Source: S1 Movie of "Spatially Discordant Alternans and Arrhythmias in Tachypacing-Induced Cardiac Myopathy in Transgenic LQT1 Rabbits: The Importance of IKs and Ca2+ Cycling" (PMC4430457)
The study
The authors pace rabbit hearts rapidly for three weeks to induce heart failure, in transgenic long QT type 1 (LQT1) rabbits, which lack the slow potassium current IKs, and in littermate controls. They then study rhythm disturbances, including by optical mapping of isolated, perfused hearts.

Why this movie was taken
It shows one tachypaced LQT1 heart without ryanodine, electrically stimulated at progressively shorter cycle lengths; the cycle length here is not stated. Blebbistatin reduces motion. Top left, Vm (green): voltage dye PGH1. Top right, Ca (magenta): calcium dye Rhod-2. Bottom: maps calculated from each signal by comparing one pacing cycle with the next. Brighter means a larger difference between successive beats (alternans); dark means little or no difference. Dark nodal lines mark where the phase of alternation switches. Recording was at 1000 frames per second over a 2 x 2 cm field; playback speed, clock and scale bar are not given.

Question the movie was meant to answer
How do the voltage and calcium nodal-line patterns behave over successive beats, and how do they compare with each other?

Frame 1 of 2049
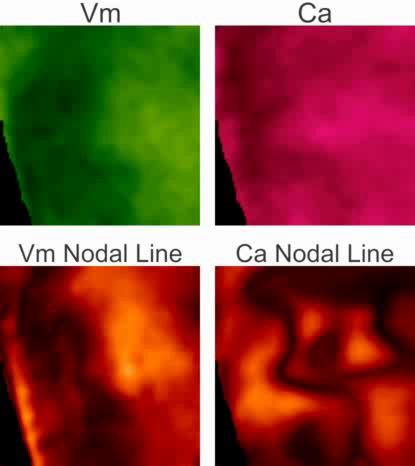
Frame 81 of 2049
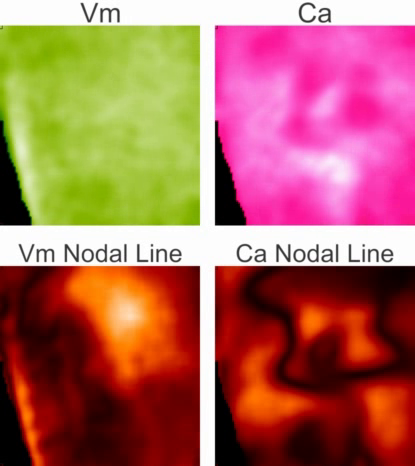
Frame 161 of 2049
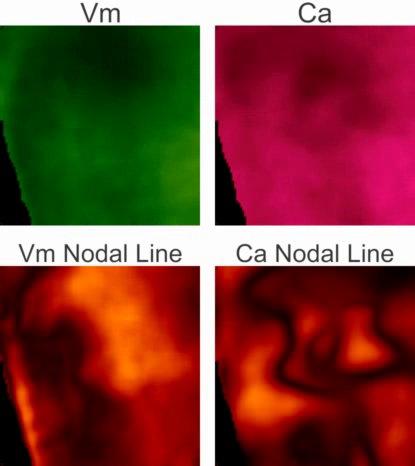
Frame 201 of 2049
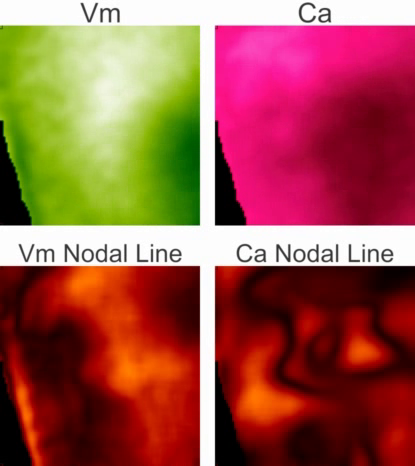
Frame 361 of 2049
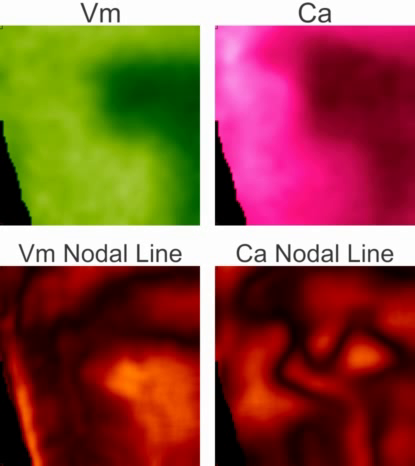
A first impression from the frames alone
Voltage and calcium alternans start with unrelated boundaries and converge on one shared arch within about five beats. Seen: at the start calcium already has a sharp folded line enclosing islands, while voltage has one broad region with diffuse margins. Voltage breaks up and gains dark bands (293-361), and the calcium loop opens into a V and flattens (361-836). By about 650-800 they share an arch. Inference: sharp calcium boundaries precede sharp voltage ones, so local calcium instability may seed discordance, with electrical coupling and restitution then pulling both toward a common boundary. Calcium does not simply impose its shape, because its own line moves too.

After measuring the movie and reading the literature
Voltage flips its beat alternation after calcium
In this one paced failing rabbit heart, voltage alternation in the upper right switches phase within about four beats, roughly a beat after calcium there, so the two come to share one boundary; voltage already had a different boundary at the start, and in the lower left voltage more often settles first.

What cannot be tested comes first: nothing in these movies intervenes on calcium in this heart, so what drives the boundary is open, and everything below is one heart and eleven beat pairs.

The reader saw voltage and calcium alternans begin with unrelated boundaries and settle on a shared arch. I rebuilt signed maps, beat by beat, from the two fluorescence panels. The displayed maps are almost exactly the absolute difference between one cycle and the next (r 0.978; same formula in Methods). They show how much beats differ, not which is longer, and look ahead at most two cycles.

The arch is real. In signed action-potential-duration maps it is found in 0 of 8 sampled columns at the first two beat pairs, 5 of 8 at the third and 8 of 8 from the fourth. But voltage already has another phase boundary at the start, hidden by the display. Nor are the signals unrelated at first: signed correlation is about 0.5 at both ends. Whole-field lines do not converge; only the arch does.

What happens is a local phase reversal of voltage in the upper right. There, among blocks where both signals cross zero, calcium crosses first in 11 of 11 by duration and 6 of 6 by amplitude, by about a beat. In the lower left voltage crosses first in 15 of 19 blocks by amplitude but only 9 of 17 by duration, and one threshold weakens this further. In the lower-right corner the two amplitudes end in opposite phase in all 8 blocks. I infer two-way coupling with a regional leader.

Results against calcium driving it: activation delay halves before voltage crosses in 10 of 14 upper-right blocks, although calcium duration crosses before that in 11 of 12; cross-prediction is weak; early calcium amplitude at the top edge is near zero by one measure and its duration has the opposite sign. In the displayed maps the calcium lead is well under a beat.

The ryanodine movie has no calcium panel; its single voltage line merely drifts.

The paper makes the core claim. Fig 7A describes an extra calcium line followed several beats later by a nearby voltage line; S3 and S4 Files say calcium is discordant or settles earlier. Figs 4 and 5 add no beat-by-beat lag. The nearest other paper, PMC5655020, has earlier and sharper calcium nodes. What is left is a refinement: signed maps show voltage's first boundary and regional differences in which signal settles first.

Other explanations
1. Conduction/restitution-driven reversal (about 0.35).
For: the alternating activation delay in the upper right collapses at pair 3 as V reverses, and falls to half before V crosses zero in 10 of 14 blocks with a V crossing; this is the order expected if conduction is an intermediate or the driver. Lower-right periods swing 134-180 frames.
Against: Ca duration crosses before the delay halves in 11 of 12 blocks with a Ca crossing. The criteria differ (half-peak against zero), so the order is suggestive only.
2. Display artefact (about 0.1 for the arch).
For: rectification hides V's first boundary, so 'diffuse to sharp' is overstated.
Against: signed maps rebuilt from the upper panels show the reversal; a two-cycle window cannot spread it over several beats.
3. Noise: successive signed maps correlate 0.76-0.99. Small early Ca amplitude at the top could still be noise.
4. Fixed tissue heterogeneity sets where both lines settle: not excluded.

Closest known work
PMC4430457 (source; opened): same claim that a Ca line precedes a nearby V line. Left over: signed maps, V's hidden first boundary, regional counts of which signal settles first.
PMC5655020 (opened, passages; nearest other paper): rabbit V/Ca mapping; Ca alternans at longer cycle length, Ca discordant while V concordant at 170 ms, Ca nodes about ten times steeper. Same ordering and sharpness; the passages describe patterns by rate, not a beat-by-beat transient.
PMC3877395 (opened, passages): simulations in which Ca patterns coarsen as APD alternans synchronises them; V smooth over about 5 mm, Ca over finer scales. Same two-way picture; simulation only.
PMC3630331 (opened, passages): multiple nodal lines and islands in canine RV with signed APD maps; passages concern voltage.
PMC10209431 (search opening only): V and Ca uncoupling in rabbit atrial cells.

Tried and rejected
Whole-line distance as a convergence measure: no better than a mirrored control late on. Regression of APD change on Ca and DI change (betas 0.06 and 0.57): it goes against a Ca effect, but DI contains the previous APD, so the terms share a variable and I do not use it. Next-beat prediction: small cross terms, no direction. APD against prior DI: r 0.15. First whole-field 'settles first' count favoured V (0.50-0.57 against 0.31-0.41), depends on threshold. A sliding signed sum reproduces the display less well (r 0.64, 0.71). S2 map correlation over time (0.34-1.0) shows the S2 map also changes early; line position was used for persistence. Limits: display-coded fluorescence, every 4th frame, one heart; regions chosen after seeing the maps.

